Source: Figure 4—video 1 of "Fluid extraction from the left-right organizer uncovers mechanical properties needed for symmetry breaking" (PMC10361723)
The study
The authors use a micropipette to manipulate the fluid inside the left-right organizer (Kupffer's vesicle, KV), a small fluid-filled organ with motile cilia, in living zebrafish embryos, and test whether left-right patterning depends on the fluid's content or on its flow.

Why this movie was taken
It documents the fluid dilution technique in one embryo at the 5-somite stage (strain not stated for the movie). The micropipette was loaded beforehand with Danieau's buffer, a physiological saline; in the assay the buffer also carried rhodamine-dextran, which bright-field does not report. The embryo is normally held by a second pipette, not evident in the first and last frames. Single panel, processed bright-field images, ×10 magnification, no fluorescent marker. The dark tapered rod entering from the top is the micropipette; the large rounded object below is part of the embryo. The KV is not labelled. No clock or scale bar is visible in the frames supplied, and the frame interval is not given.

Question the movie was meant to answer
What happens at the pipette tip and in the surrounding tissue during the manipulation, and how does the embryo look before and after?

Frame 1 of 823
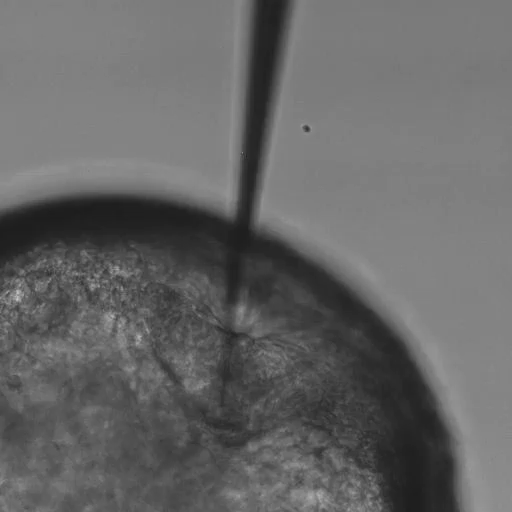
Kupffer's vesicle is a transient, fluid-filled organ near the zebrafish tailbud, enclosed by an epithelium of cells that mostly carry one motile cilium each. From other work, these cells inflate the lumen by secreting chloride through CFTR, with water following, and their tilted, beating cilia drive a circulating flow that is stronger on the left. Cells there respond with calcium signals and reduced dand5, which frees Nodal signalling (southpaw) to spread in the left lateral mesoderm. What they sense is debated: the force of the flow, or molecules it carries. Adding Danieau's buffer should dilute secreted signals, helping to separate fluid content from motion.

The embryo already appears to be penetrated. Its surface tissue is drawn into folds that converge on the pipette shaft, as expected of a cohesive epithelium under tension around a puncture or deep indentation. The shaft continues past this pucker as a thinner, fainter taper and ends beside a curved dark boundary deeper in the embryo. That boundary could be the vesicle's edge or another tissue fold; a single projected view cannot show that the tip is in the lumen. Cilia, flow and buffer delivery are not resolved here, so this frame is not an unperturbed "before" state.

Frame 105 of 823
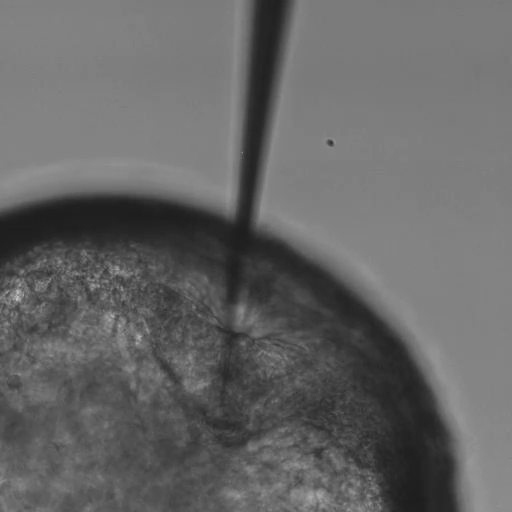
The embryo's tissue holds steady around the pipette: the surface folds still converge on the same point of the shaft, and the curved boundary near the tip keeps its position and shape. The folds have neither relaxed nor deepened, so the pipette is probably being held still, with the stretched epithelium and the tissue beneath it in mechanical balance against it. No yolk or cells are seen escaping around the shaft.

Nothing at the tip swells or collapses, so there is no sign yet of a net volume change in the vesicle. Dilution may not have started. It could also be too small to see: from other work, the lumen at this stage holds well under a nanolitre, and clear saline mixing with clear vesicle fluid would give almost no bright-field contrast. The only clear motion is a particle drifting in the bath outside the embryo, which says nothing about cilia-driven flow inside the vesicle.

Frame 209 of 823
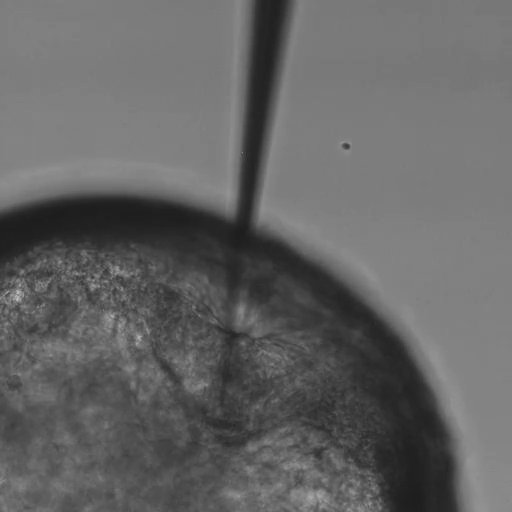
The embryo is probably beginning to give up liquid to the pipette. For roughly the first quarter of the interval nothing moves; then the lower end of the dark column inside the buried shaft, which had rested just outside the surface pucker, retreats toward the embryo's rim and has almost reached it by the end. The paling of the buried shaft is therefore clear liquid replacing a dark phase, probably air or oil, and not a change of focus, because the rest of the shaft and the tissue beside it keep their look. Retreat starts slowly and gathers speed, as expected if suction is raised gradually or a tip resistance is overcome.

The tissue has not visibly answered yet: the folds meet at the same point on the shaft and the curved boundary by the tip keeps its place. The buried shaft is narrow, so the volume moved so far is small and could leave a vesicle without a shape change that shows. The liquid may be vesicle fluid, interstitial fluid or buffer already sitting outside the tip; bright-field does not tell them apart. No tissue tears or leaks around the shaft.

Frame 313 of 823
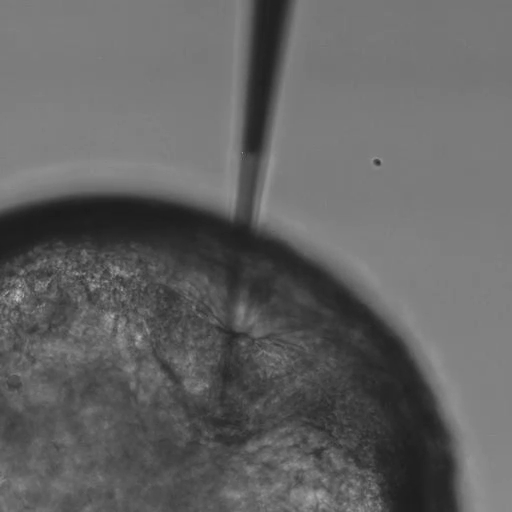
The embryo is now probably losing more fluid to the pipette. The boundary inside the shaft clears the embryo's rim early in the interval and keeps moving away from it, fast at first and then slower, leaving a clear column behind. The dark part is probably air or another immiscible phase, so the boundary is a meniscus and its retreat means liquid is entering through the tip, by suction or capillary rise. This continues the retreat that began inside the buried shaft.

The tissue at the tip starts to respond: the curved dark boundary and the ledge beneath it creep toward the pipette opening, by a few micrometres at most if the embryo is about 0.7 mm across, and lose some of their crispness. The surface folds do not move, so this is a local yielding and not a shift of the embryo or of focus. A small fluid compartment at the tip, possibly the vesicle, may be starting to deflate, although the liquid could also include interstitial fluid or buffer left near the tip. No cells or yolk granules are visible in the column. Uptake alone does not show dilution, which also requires buffer to enter the lumen.

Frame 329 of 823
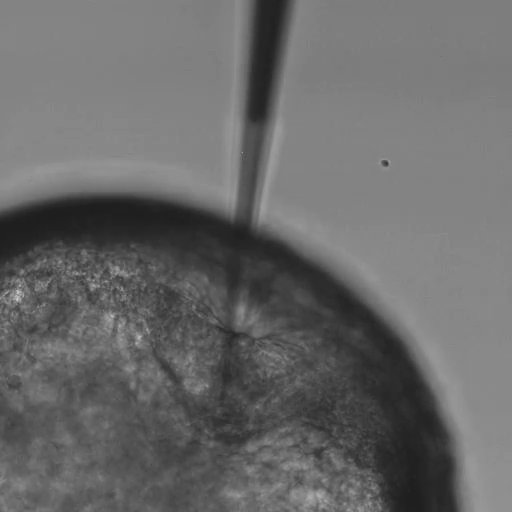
The embryo is probably still losing liquid to the pipette, but in steps: the meniscus barely moves at first, then retreats up the shaft, fastest midway through the interval. A speck fixed on the glass stays put as the meniscus passes beyond it, so the contents are moving and not the pipette. A pause followed by a surge fits stepwise suction or a briefly obstructed tip better than smooth capillary rise.

The tissue answers this surge: the curved boundary next to the tip blurs and moves further toward the opening, while the surface folds keep their focus on the shaft. Yielding that steps up together with the flow suggests that the tip draws on a compartment enclosed by this tissue, probably the vesicle. If the embryo is about 0.7 mm across, the column added here is at most about a sixth of a 50 µm vesicle, so a modest deflation is what one would expect. Interstitial fluid may still contribute. The column stays free of visible cells and yolk.

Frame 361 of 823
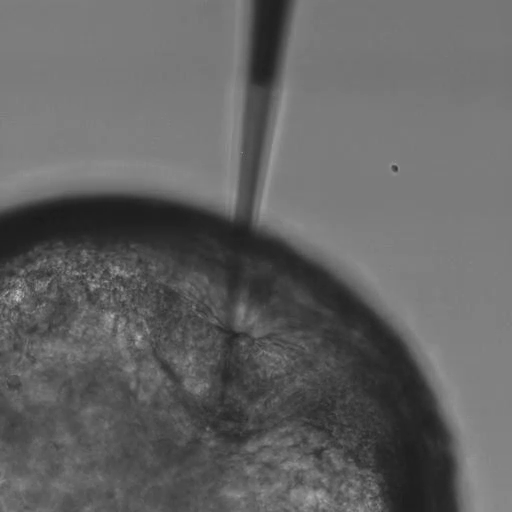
The embryo is probably still giving up liquid to the pipette, again in steps: the meniscus retreats, slows almost to a stop partway through, then moves faster up the shaft toward the end. Passive capillary rise in a widening taper should only slow down, so this second restart favours suction adjusted in steps, or a tip that repeatedly sticks and clears. The shaft also widens upward, so each unit of retreat takes more liquid than before.

The tissue by the tip keeps yielding in step: the boundary and the ledge beneath it are drawn nearer to the opening, and the single dark curve seen at the start is breaking up into blurred bands, while the surface folds stay fixed. If the embryo is about 0.7 mm across, the clear column outside it now holds at most very roughly the volume of a 50 µm vesicle. Ion-driven secretion is probably too slow to replace that loss so quickly, so a deflating vesicle would explain both the uptake and the tissue movement. The outline of the lumen itself is not resolved, and some liquid could come from elsewhere. The column remains free of visible cells and yolk.

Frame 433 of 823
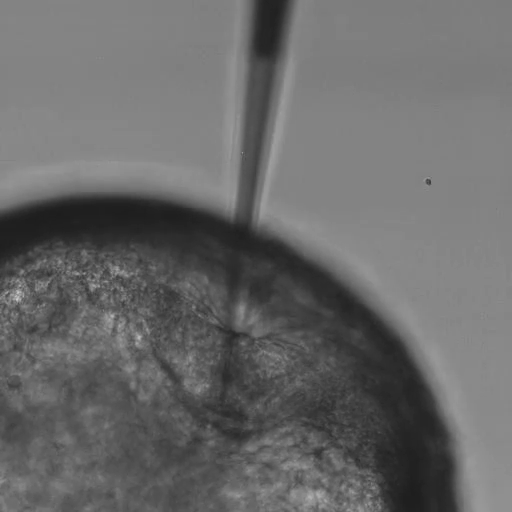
Liquid uptake from the embryo first continues, then comes to a stop. The meniscus retreats quickly early in the interval, slows, and then holds its level for more than half of it, the longest clear pause since the retreat began. Flow at the tip is therefore close to zero, probably because the applied suction now balances capillary and tissue pressure, although cells or matrix pressed against the opening could also block it.

During the last uptake the tissue at the tip deforms abruptly. Its blurred boundary reorganises into two tilted dark bands, the nearer one drawn up against the opening, roughly 10 µm from its place at the start if the embryo is about 0.7 mm across. The wall of an emptying compartment, probably the vesicle, would fold or collapse in this way. The surface folds and the tissue further away barely move, which argues against a focus change or a shift of the whole embryo. Once the meniscus stops, the folded tissue stops too and holds its new shape, with no visible recoil: either suction keeps it there or the emptied wall stores little tension. Bath saline seeping along the shaft is now a weaker explanation, since it would spare the lumen. Buffer entering the vesicle has not been shown.

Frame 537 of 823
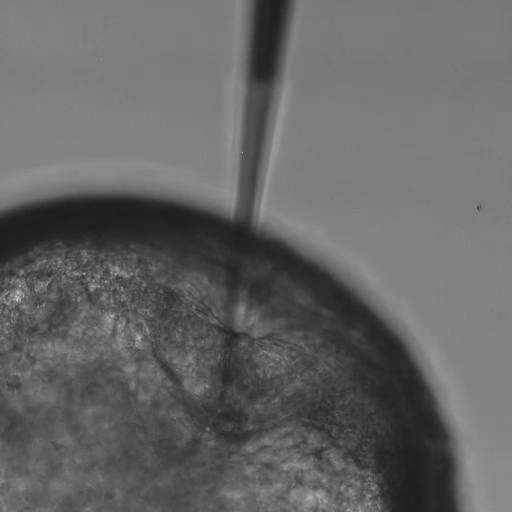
The embryo is now probably receiving liquid, the first visible reversal of flow at the tip. The meniscus holds, creeps slightly toward the embryo, then advances distinctly late in the interval before almost stopping and then creeping on. The speck on the glass stays put, so the contents moved and not the pipette. A long hold followed by a surge suggests applied pressure, since a deflated cavity recoiling should draw liquid back soon after suction eased.

The tissue at the tip responds at the same moment: during the surge the nearer of the two dark bands drops back from the opening in one step and both blur, while the surface folds stay fixed. Allowing for the taper, perhaps a fifth to a quarter of the clear column outside the embryo has gone back, and the tissue has recovered only a small part of its displacement. Partial refilling of a collapsed compartment, probably the vesicle, would look like this. The liquid nearest the tip was the last taken up, so the embryo may be getting back its own fluid, mixed to an unknown degree with buffer. Withdrawal and return would fit a mixing cycle that dilutes secreted signals while restoring volume; mixing itself cannot be seen.

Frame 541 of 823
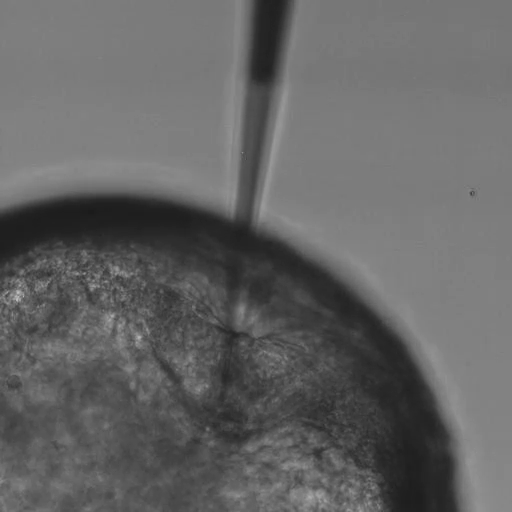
The embryo exchanges only a trace of liquid with the pipette over these few frames. The meniscus edges toward the embryo by little more than flicker, continuing the slow creep that followed the surge. The pressure applied to the pipette is therefore probably only just above the opposing capillary and tissue pressure, though a pause between steps would look much the same.

The surface folds keep their focus on the shaft, and the tissue at the tip stays in its partly recovered state, its boundary still blurred and drawn toward the opening. It neither recoils further on its own nor sinks back. A deflated compartment that stays as it is while flow is nearly zero suggests that its shape follows the volume of liquid returned, but the interval is too short to exclude slow spreading or mixing. Whether buffer has reached the vesicle lumen is still unresolved.

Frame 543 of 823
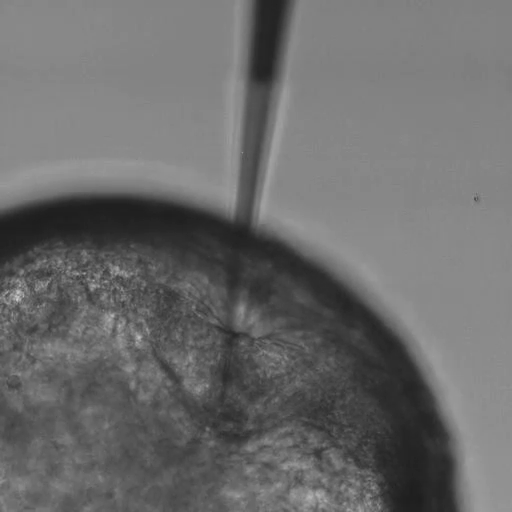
The embryo shows no resolvable exchange of liquid with the pipette over these two frames: the meniscus stays level within flicker, the surface folds converge on the same point of the shaft, and the tissue at the tip keeps its blurred, partly recovered shape. The bath and tissue brighten together, so this is a change in exposure or illumination and not clearing of the tissue by delivered saline.

The slow creep of liquid seen just before could still be running, since so short an interval would miss it. Pressure at the tip is probably close to balanced, and the compartment next to it remains mostly deflated. Any buffer already in the vesicle could keep mixing by diffusion and by any cilia still free to beat in the reduced lumen, but bright-field would not reveal it. The interval neither supports nor weakens the case for dilution.

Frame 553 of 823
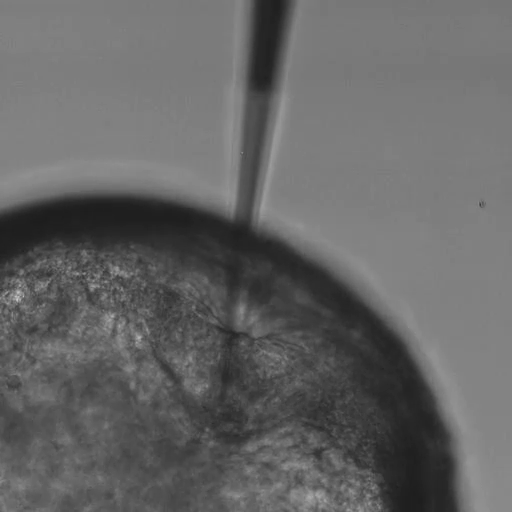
The embryo is probably receiving liquid faster again. The meniscus moves toward the embryo throughout and speeds up by the end, while the speck on the glass stays put. The preceding near-stop was therefore a slow phase and not the end of the return. An advance that accelerates suggests rising pressure in the pipette, though a partly blocked tip clearing could add to it. Passive recoil of a deflated cavity would draw liquid in with a fading rate.

Roughly a tenth of the remaining clear column goes back. If the embryo is about 0.7 mm across, that is a small fraction of a 50 µm vesicle. The tissue at the tip begins to follow, its dark bands easing slightly away from the opening, while the surface folds stay fixed and no leakage is seen around the shaft. The liquid is therefore probably refilling space emptied earlier and not spreading freely through the tissue. How much of it is buffer, and hence any dilution, remains unproven.

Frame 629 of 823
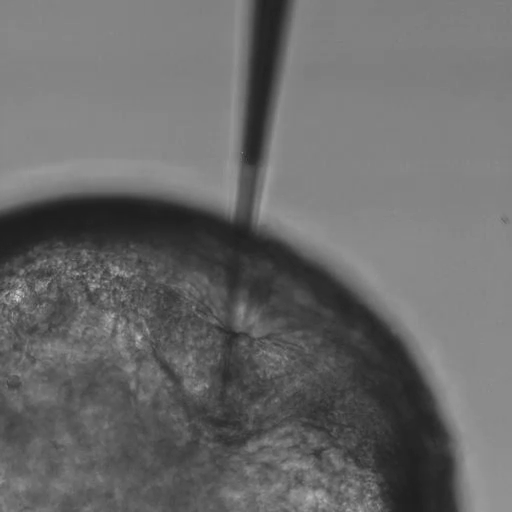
The embryo is probably still receiving liquid, now through the longest continuous return so far. The meniscus advances quickly at first, slows about midway, then keeps a steadier, slower pace, and it passes back below the speck fixed on the glass. Because the shaft narrows, the inflow falls more than the meniscus speed suggests. Sustained pressure pushing liquid through a narrow tip would fit this, with the midway slowing due to a pressure adjustment or brief resistance at the opening.

More than half of the clear column left outside the embryo has gone back, and the tissue at the tip recovers with it. The two dark bands move away from the opening, fastest while the inflow is fastest, and the single lens-like curve seen before uptake takes shape again. The surface folds stay fixed, as they did during uptake. With the meniscus back near a given level, the tissue lies close to where it lay at that level on the way out, so a compartment at the tip, probably the vesicle, seems to be refilling in proportion to the volume returned. How much buffer is in the returned liquid, and hence any dilution, cannot be seen.

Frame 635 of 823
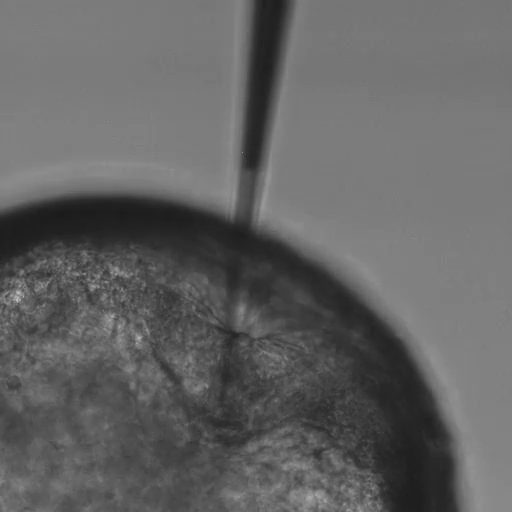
The embryo is probably still receiving liquid. The meniscus moves a little closer to the embryo without a stop or surge, perhaps easing slightly toward the end, and the speck on the glass stays put, so the shaft has not slid. An advance of this kind fits a pipette pressure that stays above the opposing tissue and capillary pressure. If the tip were in a small, sealed cavity, back-pressure should eventually build and slow the inflow, but the easing here is no larger than earlier changes of pace and so is not evidence of a full cavity.

About a tenth of the clear column left outside the embryo goes in. The surface folds keep their focus, the re-formed curve near the tip changes too little to resolve, and no leakage appears around the shaft. The small volume is therefore taken up without visible strain, probably in the compartment that has been refilling. The slight overall darkening includes the bath, so it is not a tissue response.

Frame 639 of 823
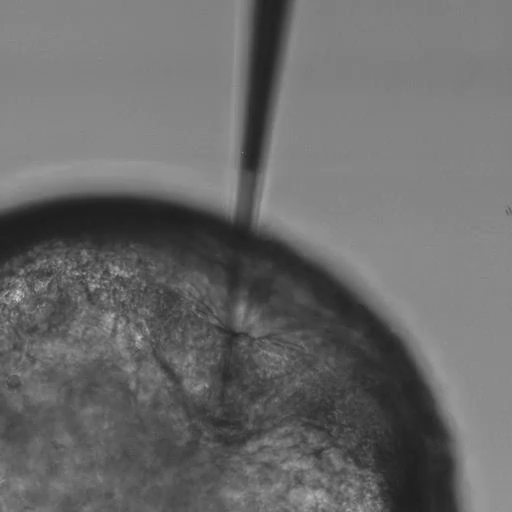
The embryo's intake of liquid continues, perhaps slightly slower. The meniscus edges toward the embryo by an amount only somewhat above flicker, at about two thirds of the pace just before. Inflow is therefore small but not stopped, as when pipette pressure comes close to balancing capillary and tissue pressure. Back-pressure building in a filling cavity would also slow the return, as would a partly obstructed tip. Earlier slow phases were followed by faster flow, so this does not show that the cavity is full.

The tissue does not help to choose between these over so few frames: the surface folds keep their focus on the shaft, the lens-like curve by the tip keeps its largely recovered shape, and nothing is seen leaking along the shaft. Bath and embryo brighten together, so this is illumination and not tissue clearing. Whether the returned liquid has diluted the vesicle's contents remains unresolved.

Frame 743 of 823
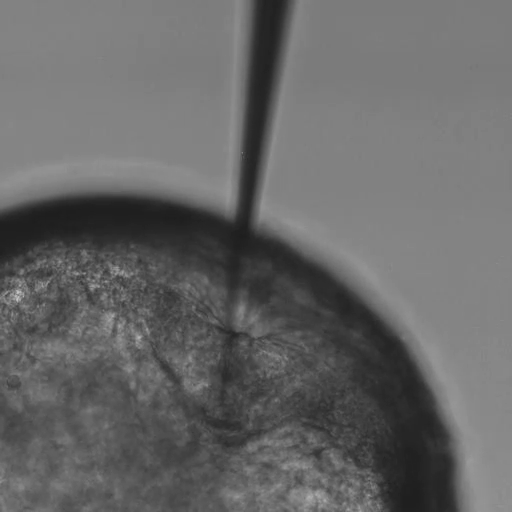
The embryo has probably now taken back all the liquid that had risen into the part of the pipette outside it. The meniscus advances in small steps, one of them brisk, and slips below the embryo's rim near mid-interval. Averaged over the steps, it moves slightly faster as the shaft narrows, so inflow stays roughly constant, which argues against back-pressure from a filled, sealed cavity.

Inside the embryo the dark column can still be followed faintly, lengthening down the buried shaft. It slows toward the end and stops short of the pucker, outside its starting level, so a little clear liquid still lies between it and the tip and no bubble reaches the tissue.

The tissue at the tip completes its recovery: the boundary and the ledge below it return to their first positions, and the lens-like curve is crisp again. A compartment there, probably the vesicle, has thus deflated and refilled with little lasting deformation. The sequence resembles one withdraw-and-return cycle, in which embryo fluid could mix with buffer loaded near the tip and go back diluted at nearly constant volume. That the exchanged fluid came from the vesicle is still an inference.

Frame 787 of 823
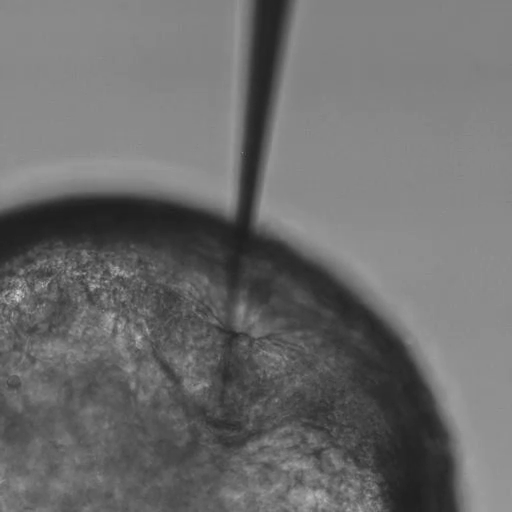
The embryo is probably still receiving a last trace of liquid. The dark column in the buried shaft lengthens very slightly toward the surface folds even though the bath is brighter, so the meniscus is creeping in, far more slowly than before. Pressure in the pipette is therefore probably nearly balanced. No bubble appears at the tip, so air has probably not entered the tissue.

The folds still converge on the shaft, and the boundary near the tip keeps the crisp shape to which it returned, with no delayed swelling, recoil or leakage. The tissue therefore tolerates the withdrawal and return without visible damage at this magnification, although cilia and junctions are not resolved. The pipette is still in place, so whether the puncture closes cannot yet be judged. Any dilution of the vesicle fluid would have to be shown by the dextran fluorescence, not by this view.

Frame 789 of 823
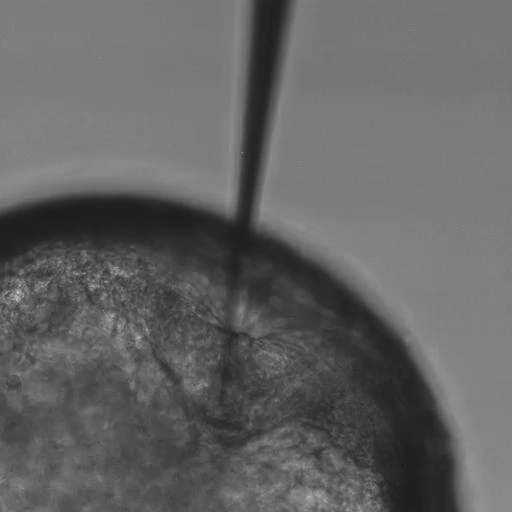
The embryo shows no resolvable response over these two frames. The surface folds still converge on the pipette, the boundary near the tip keeps its shape, and nothing bulges, recoils or leaks along the shaft. Bath and tissue darken together, so this is an illumination change and not tissue becoming denser. The buried shaft darkens no more than its surroundings, so the slow creep of the dark column makes no measurable step here.

The tissue therefore remains in mechanical balance with the held pipette after the return of liquid, and no bubble marks air entering it. Net flow at the tip is probably very small, too slow to detect over so short an interval. If buffer did reach the vesicle, diffusion and ciliary stirring could still be mixing it, which bright-field cannot show.

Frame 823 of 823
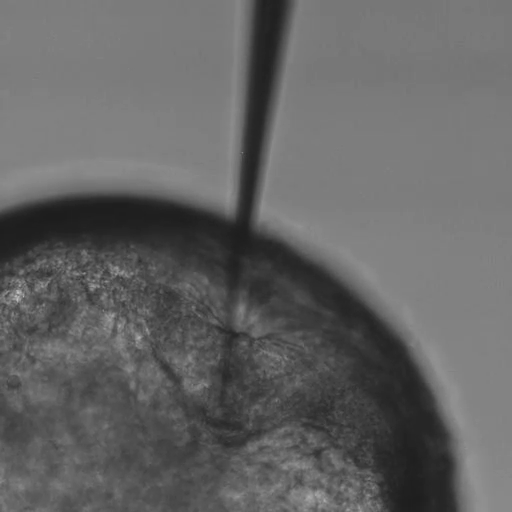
The embryo ends the movie almost at rest, probably still taking in a trace of liquid. The dark column in the buried shaft creeps a little further toward the surface folds but remains short of its starting level. The folds converge on the same point of the shaft, the boundary near the tip keeps its recovered shape, and no bubble or leakage appears, so the tissue is in near balance with the pipette.

Because the pipette was inside at the start and remains inside now, the movie shows neither an untouched embryo nor one recovering after withdrawal, so wound closure cannot be judged. Across the whole sequence the embryo probably gave up liquid in steps and took most of it back, while the tissue at the tip was drawn toward the opening and then returned, with no visible lasting deformation. That fits deflation and refilling of the vesicle, and dilution by mixing at nearly constant volume, which could lower the concentration of secreted signals. Whether buffer reached the vesicle, how far it was diluted, and whether ciliary flow or left-right patterning changed are not shown here.

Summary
Kupffer's vesicle is a ciliated epithelium around a small fluid lumen. From other work, its cells secrete the fluid and drive the flow used to set left and right. Diluting the fluid should lower any secreted signal.

The pipette is already inside at frame 1, with surface folds converging on its shaft. A meniscus in the buried shaft rests until about frame 130, then retreats, clears the embryo's rim near frame 230 and moves on in steps, so the embryo is probably losing liquid. Uptake stops near frame 381 and holds to about 470. Return begins as a slow creep, surges at frames 511–519, almost stops until about 530, then continues at a varying pace. The meniscus passes below the rim near frame 690 and is still creeping at the end, somewhat short of its starting level.

The tissue at the tip follows this cycle. Its lens-like boundary begins to move toward the opening between frames 209 and 313, folds abruptly into two tilted bands at frames 361–377, holds there, steps back at 511–519, and regains its first position and shape by about 743. A compartment at the tip, probably the vesicle, therefore seems to deflate and refill.

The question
The movie answers partly. At the tip, liquid probably enters the pipette (about frames 130–381) and most of it goes back (about 473–823). The tissue next to the tip is drawn roughly 10 µm toward the opening, if the embryo is about 0.7 mm across, and recovers during return (compare 1, 433, 543, 639 and 823), while the surface folds barely change. No leakage, escaping cells or tearing is visible. The embryo looks nearly the same at frames 1 and 823, but the pipette is in place in both, so neither an untouched embryo nor a healed puncture is shown. Bright-field cannot show that buffer entered or diluted the lumen, or what happened to cilia, flow or later patterning.

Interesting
1. The tissue at the tip changes reversibly, and its position is about the same at a given meniscus level during uptake and return (compare 361 with 541, and 313 with 611). Its shape thus seems set by the volume exchanged, as for a closed compartment. In the study's extraction-only movie at the same stage, tissue at the tip collapses into a slit that persists to the end. I am confident of the change, fairly confident that it is the vesicle. Imaging labelled membranes and dextran in three dimensions during one cycle would test this.

2. The meniscus holds for about frames 381–470 without slipping back, although the compartment looks deflated. The emptied wall may store little elastic tension, or pipette suction may be balancing it. Confidence is low, because pressure is unknown. Recording pressure with lumen volume, with and without myosin inhibition, would separate these.

3. The surface folds stay fixed while the deeper boundary moves. The outer epithelium may be mechanically decoupled from the vesicle, or be pinned by the pipette. The difference is clear and makes a focus change or whole-embryo shift unlikely; its cause is a guess. Tracking labelled cells in both layers while varying the exchanged volume, then withdrawing the pipette to follow recoil, would test it.

